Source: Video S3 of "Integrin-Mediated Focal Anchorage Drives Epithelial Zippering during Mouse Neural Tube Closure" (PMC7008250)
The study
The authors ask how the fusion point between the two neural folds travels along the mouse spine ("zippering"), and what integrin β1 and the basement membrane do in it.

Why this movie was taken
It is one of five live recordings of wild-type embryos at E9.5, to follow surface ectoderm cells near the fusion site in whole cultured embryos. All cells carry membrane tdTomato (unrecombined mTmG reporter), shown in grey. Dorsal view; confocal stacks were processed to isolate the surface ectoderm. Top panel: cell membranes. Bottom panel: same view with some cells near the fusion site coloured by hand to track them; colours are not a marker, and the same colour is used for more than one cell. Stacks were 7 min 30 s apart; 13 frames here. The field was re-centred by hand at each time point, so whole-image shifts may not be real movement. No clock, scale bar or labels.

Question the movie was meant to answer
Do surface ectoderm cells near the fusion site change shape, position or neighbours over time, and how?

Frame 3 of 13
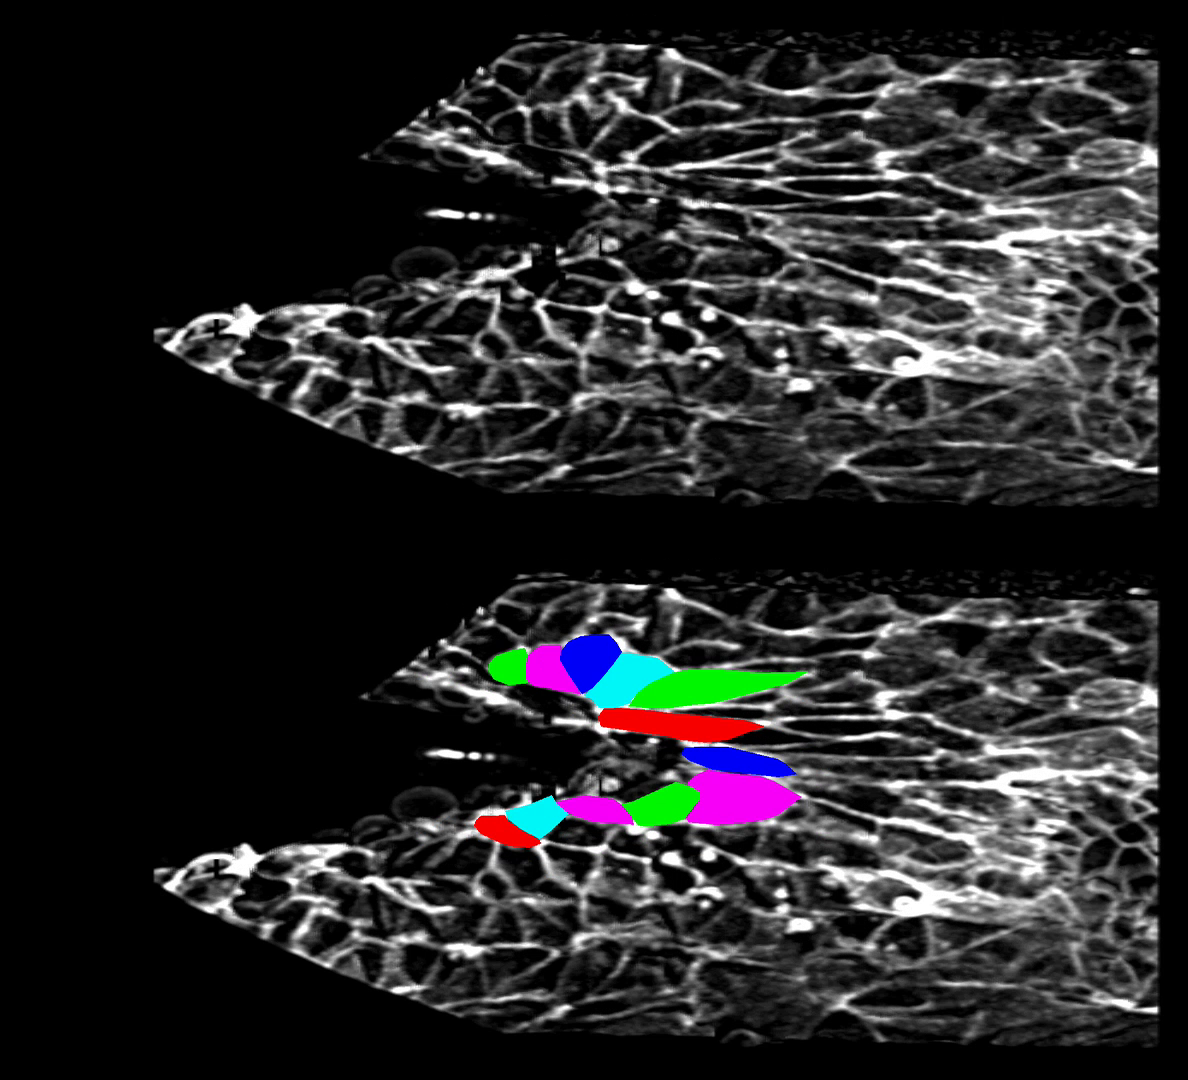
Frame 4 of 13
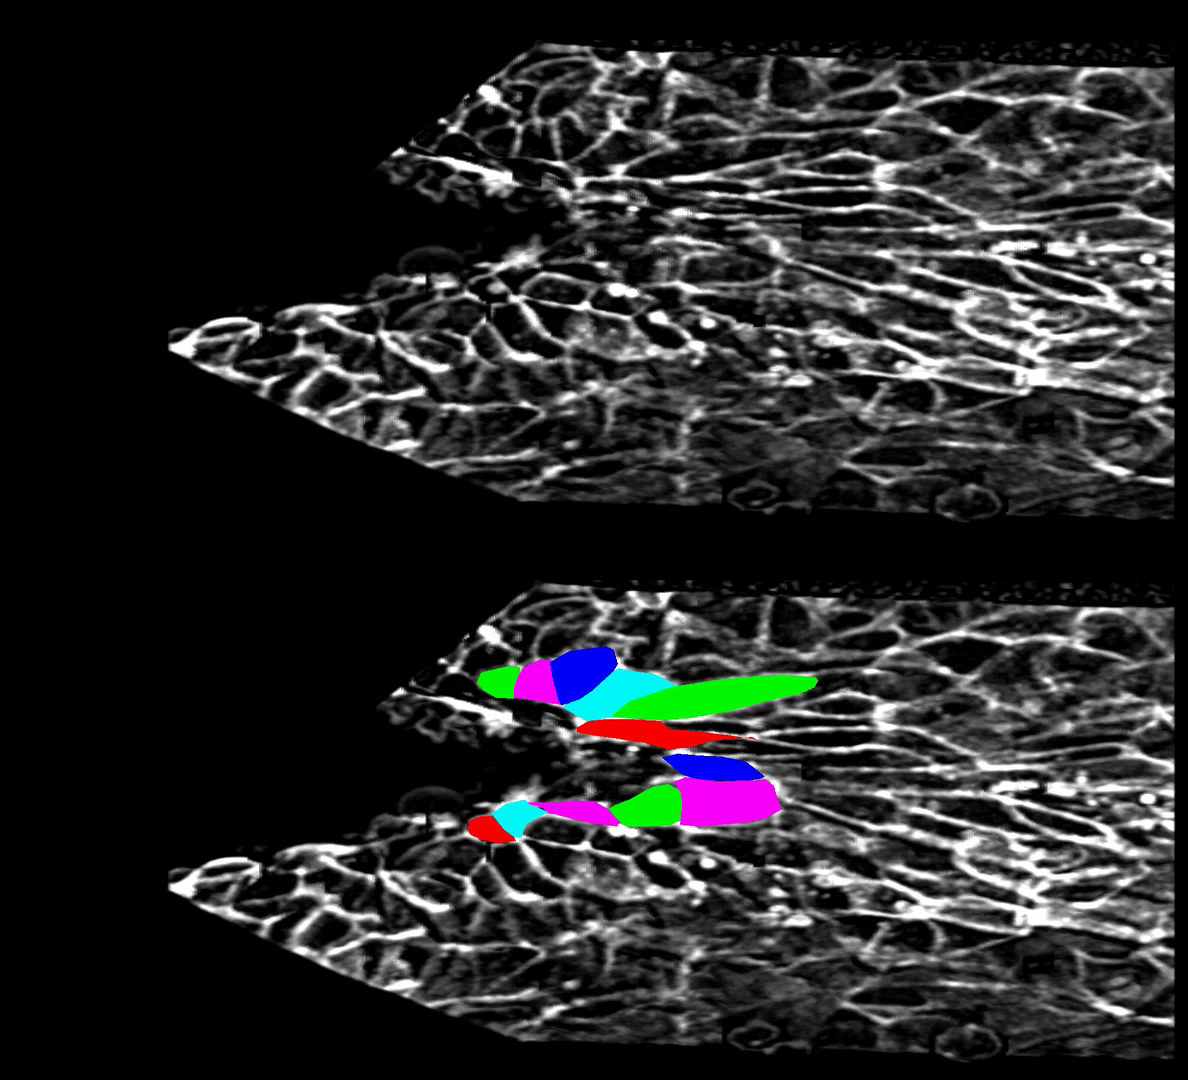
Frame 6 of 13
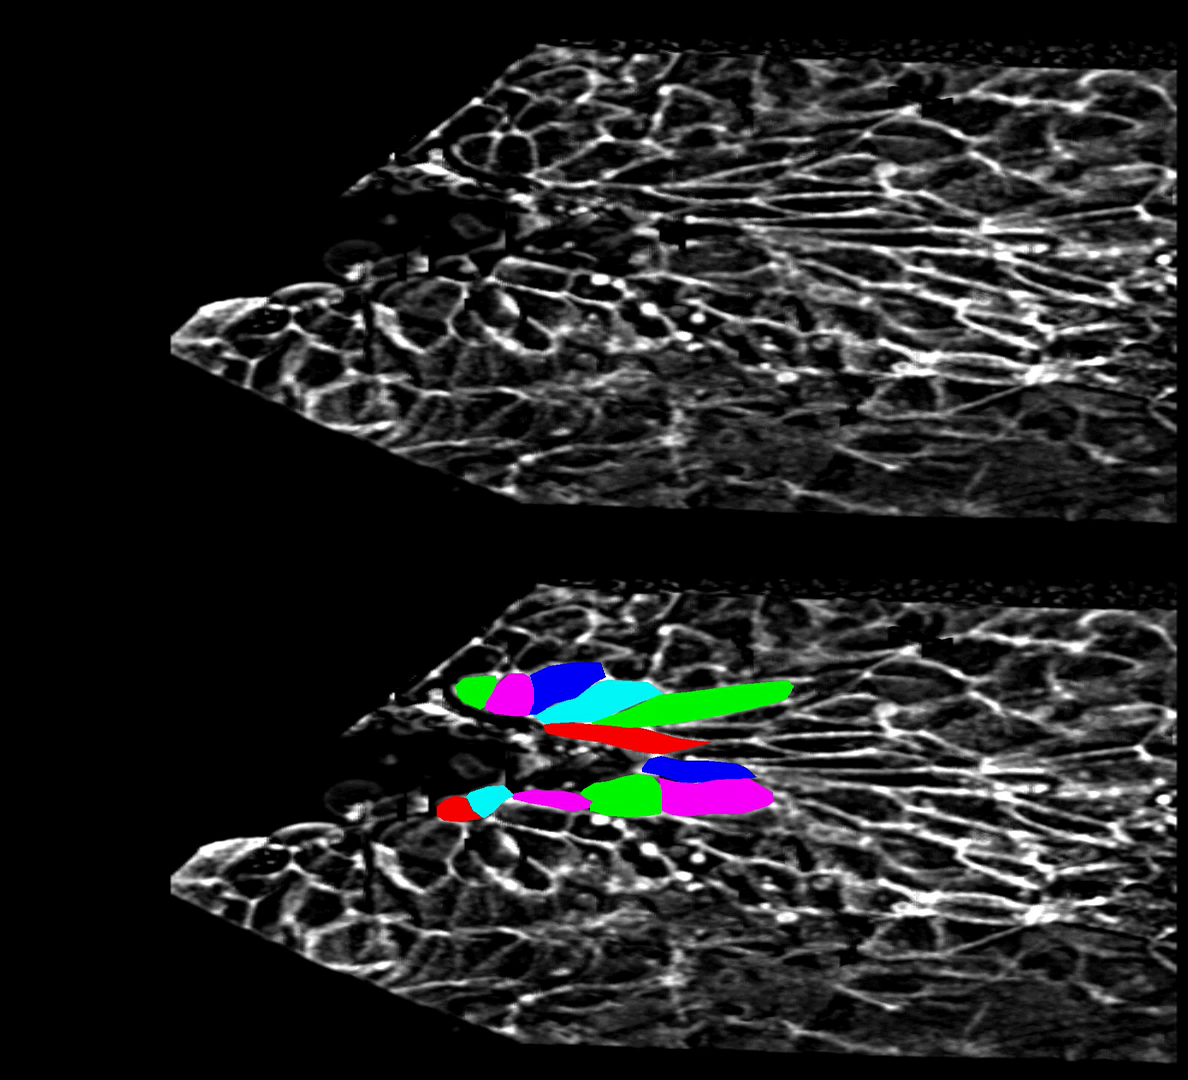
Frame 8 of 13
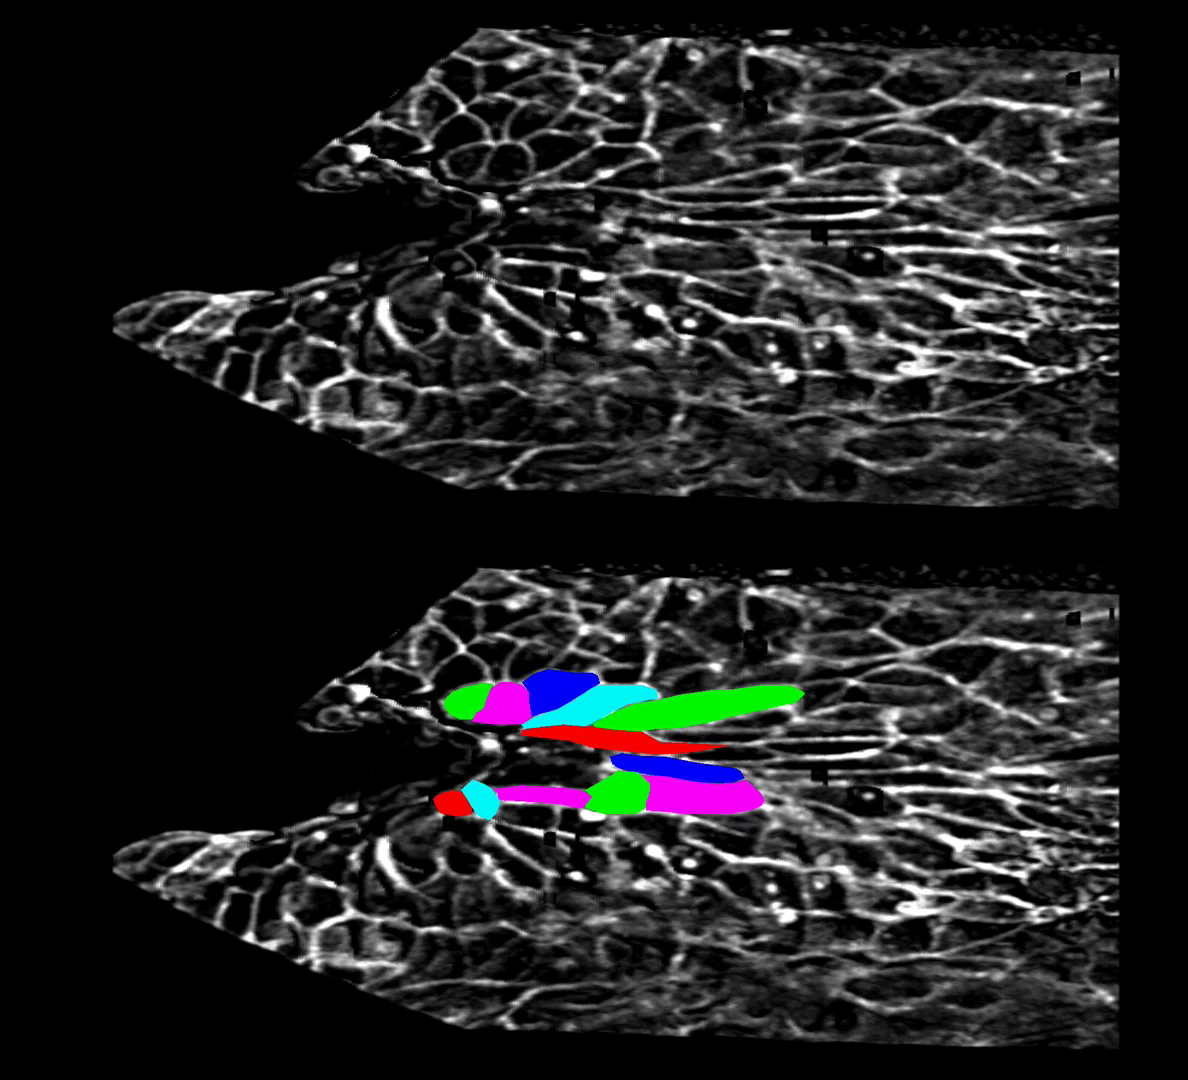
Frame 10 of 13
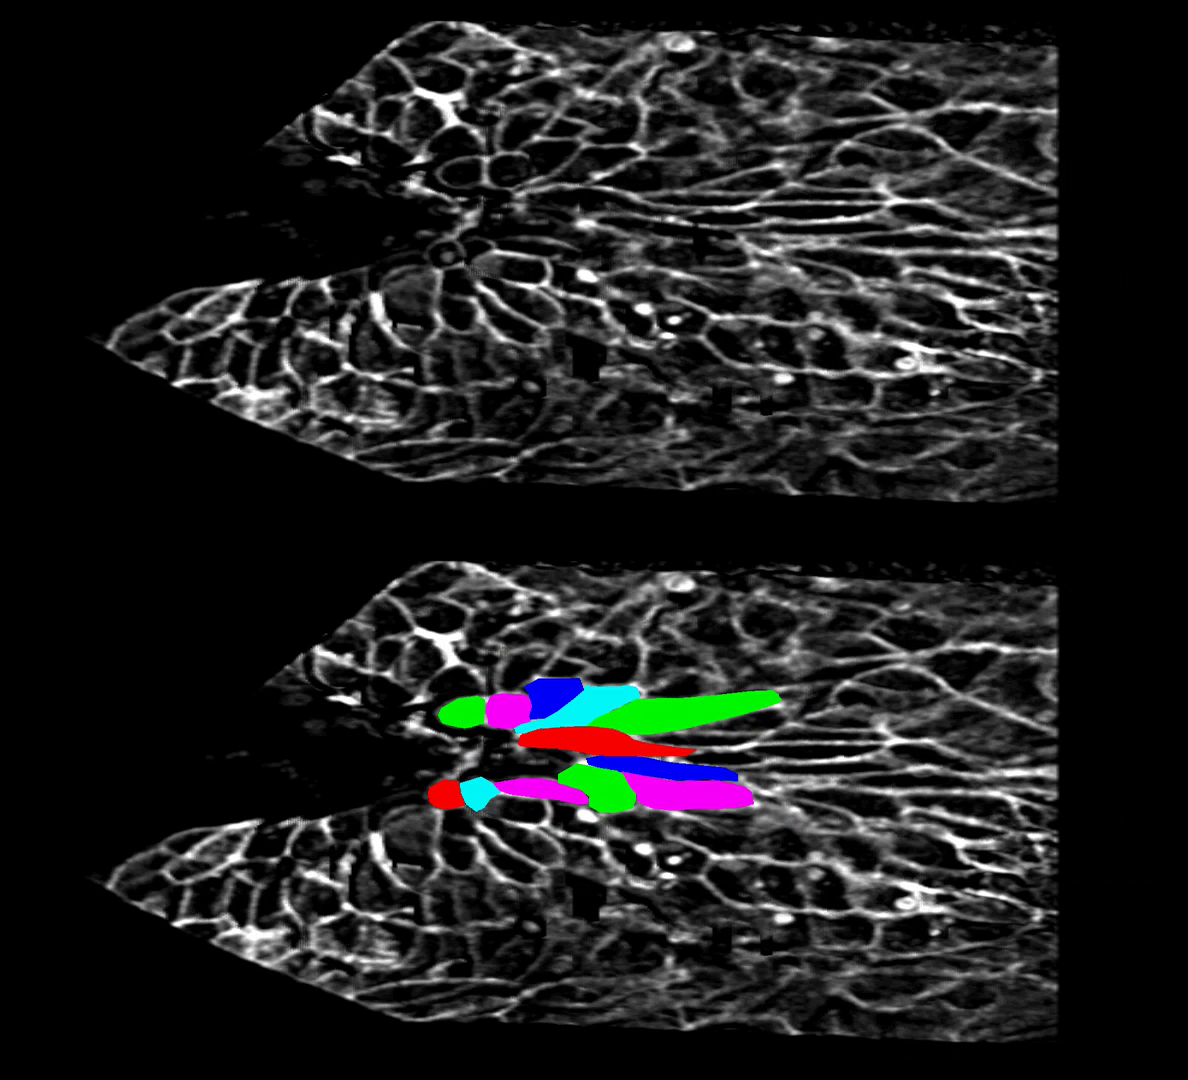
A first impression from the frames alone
The thin midline cell slides past successive upper-fold cells and may hide a neighbour exchange. Seen: the thin cell's leading end starts about level with the front of the long upper-fold cell. By frames 8-10 it has passed the next cell and nearly reaches the second cell from the caudal end of the row. The fourth upper-fold cell first pushes a wedge between the thin cell and the third cell (about frames 6-10). The wedge then looks shorter in frames 11-13, and the thin cell's tip lies against the third and second cells. The drawn order never changes, but the midline-side border of the fourth cell, which faced untracked tissue in frame 1, ends up mostly covered by the thin cell. Inference: contacts with untracked rim cells were probably lost, so 'no completed exchange' may hold only for order along the arc and miss exchange across it. Hand outlines could hide thin cells in between.

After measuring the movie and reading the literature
Neighbours meet beneath a cell left behind
As the closing point of the mouse spine moves on, one skin cell on each side is left behind and the cells on its two flanks appear to touch beneath it; this is seen in hand-drawn outlines on both sides of one embryo but was not repeated by the few cells coloured in three other movies.

Surface ectoderm cells near the closing point of the mouse spine narrow toward a shared vertex and then exit rostrally. The first reader saw the thin upper midline cell (T) slide past successive cells and suspected a hidden exchange.

What speaks against this comes first. T's drawn outline shifts about 70 px relative to its neighbours, but raw texture beneath it shifts only 16-20 px. The same matching recovers artificial jumps of up to 40 px, so a real slide of the drawn size should probably have been seen, although true matches are weak. Most of the drawn shift falls in frames 1-4, where frame 2 has blank blocks over T and outlines enclose internal membranes. T never passes U4, and in frames 11-13 U4's tip separates it from U3 and U2. The early U4-T gap is bright membrane without a lumen, so a point contact may already exist. No old contact is fully lost, so no complete T1 is shown.

What remains is a border gain. As drawn, U4 and T share no border in frames 1-2 and 34-83 px afterwards, while U5 stays with the row and is left behind. The lower fold, which I had not measured at first, shows the same: the midline blue cell draws ahead of its magenta neighbour by 37-55 px late in the movie and gains 16-60 px of border with the next green cell, initially 25 px away. Raw texture supports the motion of the blue and green cells, but not that of the magenta outline. That makes 2 of 2 trios, in one embryo.

The other movies do not repeat it. Sustained passing occurs in 0 of 6 coloured pairs; one pair passes briefly and reverses. The one chain of three cells shows no contact gain. These movies colour few cells, so they test the border gain poorly.

The likeliest cause is ordinary semi-rosette turnover: the vertex moves on, one cell is left behind, and its flanks meet. Border gain is seen in outlines; junction formation, anchoring and cause are untested. An outline error remains about 0.4 likely for the upper fold.

The paper's models draw exit pair by pair, but Fig 7H appears to contain a similar meeting of blue and green beneath red, unremarked in the text read. Release followed by T1 transitions is reported in the hindbrain (PMC8126771), and partner exchange is listed as a spinal zippering step (PMC13754217). This is at most a new case of a known kind, of low interest.

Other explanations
1. Outline or identity error for T in F1-3 (upper fold). For: blank blocks in F2, internal membranes, 43 px tip jump in one step, raw motion about a quarter of drawn, and the matching control recovers jumps of that size. Against: outline lies on bright membrane in every frame (p 0.00-0.05 against shifted outlines); weak texture match could follow U5's membrane instead; the lower fold shows the same change with supported motion of Lb. About 0.4 for the upper fold; it may coexist with a real event in the lower fold.

2. Pre-existing point contact at the vertex that lengthens, with no new neighbour. For: U4-T gap in F1-2 is bright with no lumen; semi-rosettes share a vertex. Against: lower fold Lb-L2 starts 25 px apart (fill of that gap not tested). About 0.3 for the upper fold; overlaps with the best explanation.

3. Active sliding of T past successive cells. Against: raw motion, net -2 px after F4, never passes U4, 0 of 6 pairs elsewhere. About 0.05.

4. Persistent thin untracked cell between T and U4. For: two or more peaks in 35-58% of columns in F3-13 (U4-U5: 0%). Against: drawn gaps 1-3 px, one membrane seen by eye; peak test not discriminating (separated T-Lb control gives mostly one peak). About 0.05.

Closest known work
Nearest: PMC8126771 (opened), mouse hindbrain neuropore. Row 1 cells release the rim at the zippering point, then undergo T1 transitions with former Row 2 and 3 cells. Same: live mTmG surface ectoderm, release then new partners. Differs: hindbrain, outer-row partners, complete T1. Left as new: a possible spinal case in which flanking cells of the same fold gain a border beneath the cell left behind.

PMC13754217 (opened): mouse spinal zippering, lists "zipper advancement through midlines cell partner exchange" as step vi. Same tissue and idea; no such trio in the passages read.

PMC7008250 (source, opened): rosette and rostral exit; exchange not named for mouse.

PMC7614165 (opened): protocol; exit from the semi-rosette, "cellular rearrangements", 2D manual segmentation.

PMC6069860 (opened): hindbrain cells gather and are released after closure.

Hashimoto 2015 (Ciona): seen only as cited, not opened.

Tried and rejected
- First version said U5 "withdraws" and is 58-80 px behind the "row's leading group": corrected. U5 stays with the row (70-88 px from its mean).
- First version omitted the lower-fold replicate, the mmc8 transient pass and the bright F1-2 gap; all added.
- Optical flow for F2-F4: recovers 72-91% of imposed 5-10 px steps, mostly fails at 15 and 25 px. Patch matching recovers 40 px and is preferred.
- Intensity-peak test for a hidden cell: not discriminating.
- Automatic gap apex: jumps once the gap bridges, not used.
- Outline brightness against shifted nulls: T as good as its neighbours, so it cannot detect a merged outline.
- "T lies against U3 and U2": rejected.

